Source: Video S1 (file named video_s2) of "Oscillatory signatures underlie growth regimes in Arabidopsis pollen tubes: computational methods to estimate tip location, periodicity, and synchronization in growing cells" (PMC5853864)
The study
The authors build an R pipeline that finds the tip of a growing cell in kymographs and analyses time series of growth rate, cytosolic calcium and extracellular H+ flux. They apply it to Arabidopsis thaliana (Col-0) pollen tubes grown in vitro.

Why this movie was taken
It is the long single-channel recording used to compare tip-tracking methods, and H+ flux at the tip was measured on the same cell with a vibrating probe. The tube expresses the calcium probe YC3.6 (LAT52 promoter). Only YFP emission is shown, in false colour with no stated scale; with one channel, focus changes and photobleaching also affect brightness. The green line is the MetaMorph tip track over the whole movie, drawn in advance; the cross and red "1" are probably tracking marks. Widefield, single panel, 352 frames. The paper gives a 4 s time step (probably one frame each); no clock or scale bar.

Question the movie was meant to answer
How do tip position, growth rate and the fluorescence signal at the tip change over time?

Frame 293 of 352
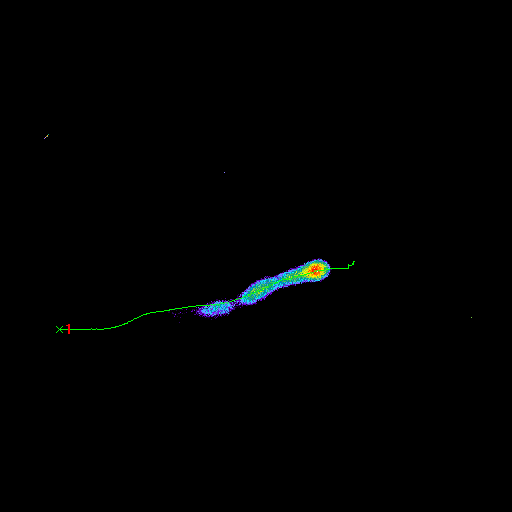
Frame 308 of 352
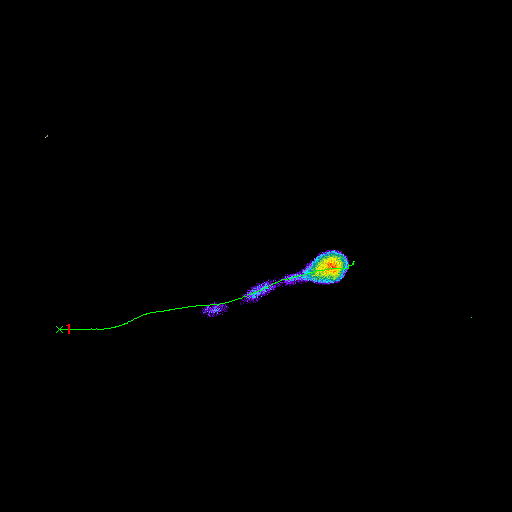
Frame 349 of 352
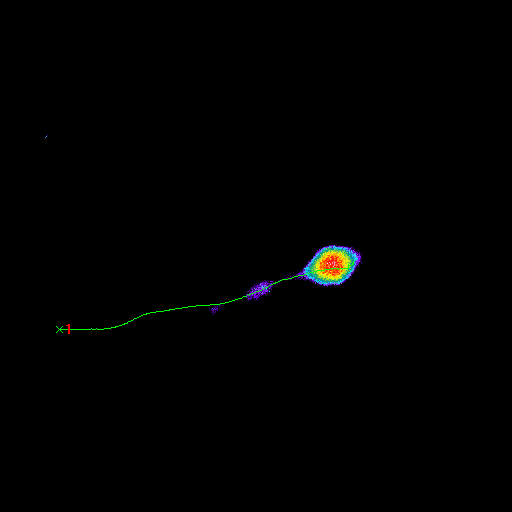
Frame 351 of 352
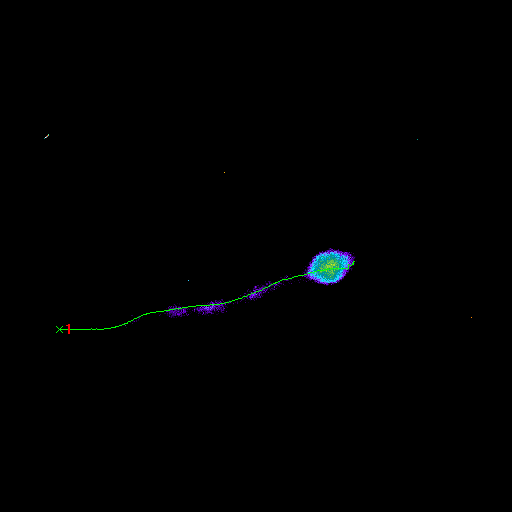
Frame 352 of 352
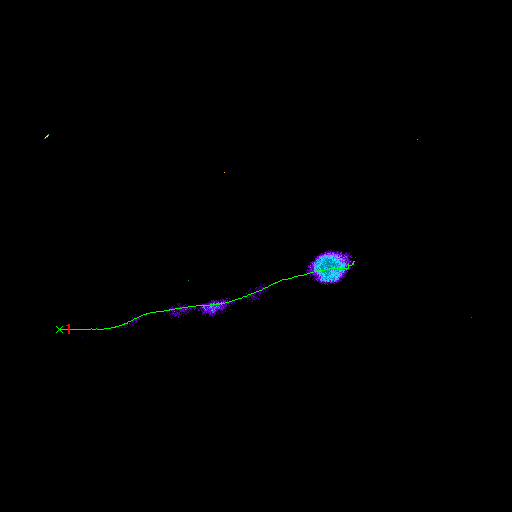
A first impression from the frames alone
Signal appears in old shank as the bulb fades, possibly a rearward wave. The shank segment close behind the bulb is the visible one at 349. By 351 patches are visible much further back, and at 352 the older swelling is brighter, the near shank is weaker, and faint specks reach toward the first bend. Fixed background points return at 351, so much of the first reappearance is display rescaling, but the opposite changes in near and far shank from 351 to 352 cannot come from one display gain. A backward slug of cytoplasm or a calcium wave set off by tip failure could do this. A wave would mean that the failing tip signals to the rest of the cell.

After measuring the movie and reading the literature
Old shank "lights up" because display rescales
In the last two frames of one movie the old part of a pollen tube seems to light up as its swollen tip fades, but every frame shows only about its 2,100 brightest pixels, and the paper's own fixed-scale plot shows the tip and near shank going dark with no visible brightening behind them.

A pollen tube stops, swells into a balloon and, in its last three frames, dims at the tip. As it dims, patches appear far back in the old shank. The first reader wondered about a rearward calcium wave or slug of cytoplasm. This is one event in one tube. Raw counts and a YFP/CFP ratio are not available, so the decisive tests cannot be run.

The displayed change is there. From 349 to 352 the old swelling goes from 66 to 302 lit pixels (earlier maximum 165) and the first bend from 0 to 74, while the neck goes from 73 to 5 and the bulb from 1653 to 1097. The reader was right that one display gain cannot move near and far shank in opposite directions.

The trap is the display. In 352 of 352 frames the number of lit pixels is nearly constant, 2117 +/- 74: only about the 2,100 brightest pixels are drawn. When the bulb loses pixels, something else must appear. Fixed background pixels confirm that the window fell. Two of four flicker and were set aside; the two steady ones were black at 349 and reach 1188 and 794 at 352. None of 1097 bulb pixels or 778 old-shank pixels exceeds either. If those two are steady in raw counts, an inference, the old shank at 352 is still dimmer than what was painted black at 349. Some dimmer background pixels stay black throughout, which limits how far the window fell.

The paper's fixed-scale raw kymograph (Fig. S3) spans the recording. Its last strip shows the bulb dropping from red to light blue and the near shank from cyan-green to dark blue; the old shank stays dark blue, without a patch. So the order swap looks like a fall near the bulb, not a visible rise far back. The strip is too narrow to exclude a slight rise.

Why the light fell is untested. The authors blame refocusing for blocks in this kymograph, and background pixels jump over about three frames at both blocks, near 115 and 236. But the final bulb loss is larger, and the outline shrinks and shifts about 3 px at 350, as a collapse would. The brighter neck at 350, the apparent wave start, lies within earlier fluctuation.

The other movie crops a different tip and cannot test this. A calcium rise spreading from apex to shank before rupture is already reported in H2O2-treated Arabidopsis tubes (PMC7529407), so even a true wave would be of a known kind. Verdict: a display artefact exposing an abrupt, unexplained loss of tip signal.

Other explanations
1. Focus or stage change (about 50% as cause of the loss). For: the paper blames refocusing for fluorescence blocks; the two blocks in Fig. 5A, at about 7.7 and 15.7 min, match frames 115 and 236, and in 2 of 2 of these background pixels rise over about 3 frames; at 236 the shank falls as the tip rises, the reverse of 351-352. Against: bulb outline shrinks (1912 to 1185 px) instead of spreading, though the floating black level weakens this; bulb dimming is far stronger than at 115 or 236.
2. Bulb collapse or leak (about 40%). For: outline recedes and centroid shifts about 3 px at 350. Against: no expelled cloud seen, though the display would hide a dim one.
3. Lamp dimming or shutter alone (under 5%): should not swap near and far order.
4. Backward cytoplasm slug (about 5%). For: displayed order neck 350, swelling 351, bend 352. Against: neck value at 350 within earlier range; no bright patch in Fig. S3.
5. Rearward calcium wave (about 3%): same order for it, same kymograph against it; the ratio test cannot be run.

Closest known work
PMC5853864 (source, opened): same cell; plots the terminal drop in Fig. S3 and explains fluorescence blocks by focus; does not discuss the last frames in the passages read.
PMC7529407 (opened, passages): nearest for the wave reading. In H2O2-treated Arabidopsis pollen tubes a calcium rise at the apex before rupture 'then propagated down the shank' while the apex stayed high. Same: tip-to-shank signal around tip failure. Differs: calcium reporter, applied H2O2, apex stays bright; here the apex dims and no raw shank rise is visible. Nothing is left as new.
PMC2879413 (opened, passages): maize tube burst by ZmES4; at most the same end state.
PMC5853307 (opened, passages): commentary on the source; no mention found.

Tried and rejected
Absolute intensity recovery: both ends of the display window float. Bulb half-maximum area to tell defocus from collapse: inconclusive, black level unknown. Using all four background pixels as steady markers: rejected after a check, two flicker; only A and C kept, and the earlier claim that all rise together is withdrawn (B dips at 352). Frame-350 neck brightening as a wave start: rejected, inside the 325-349 range. A check used a wrong crop; a check replaced it.

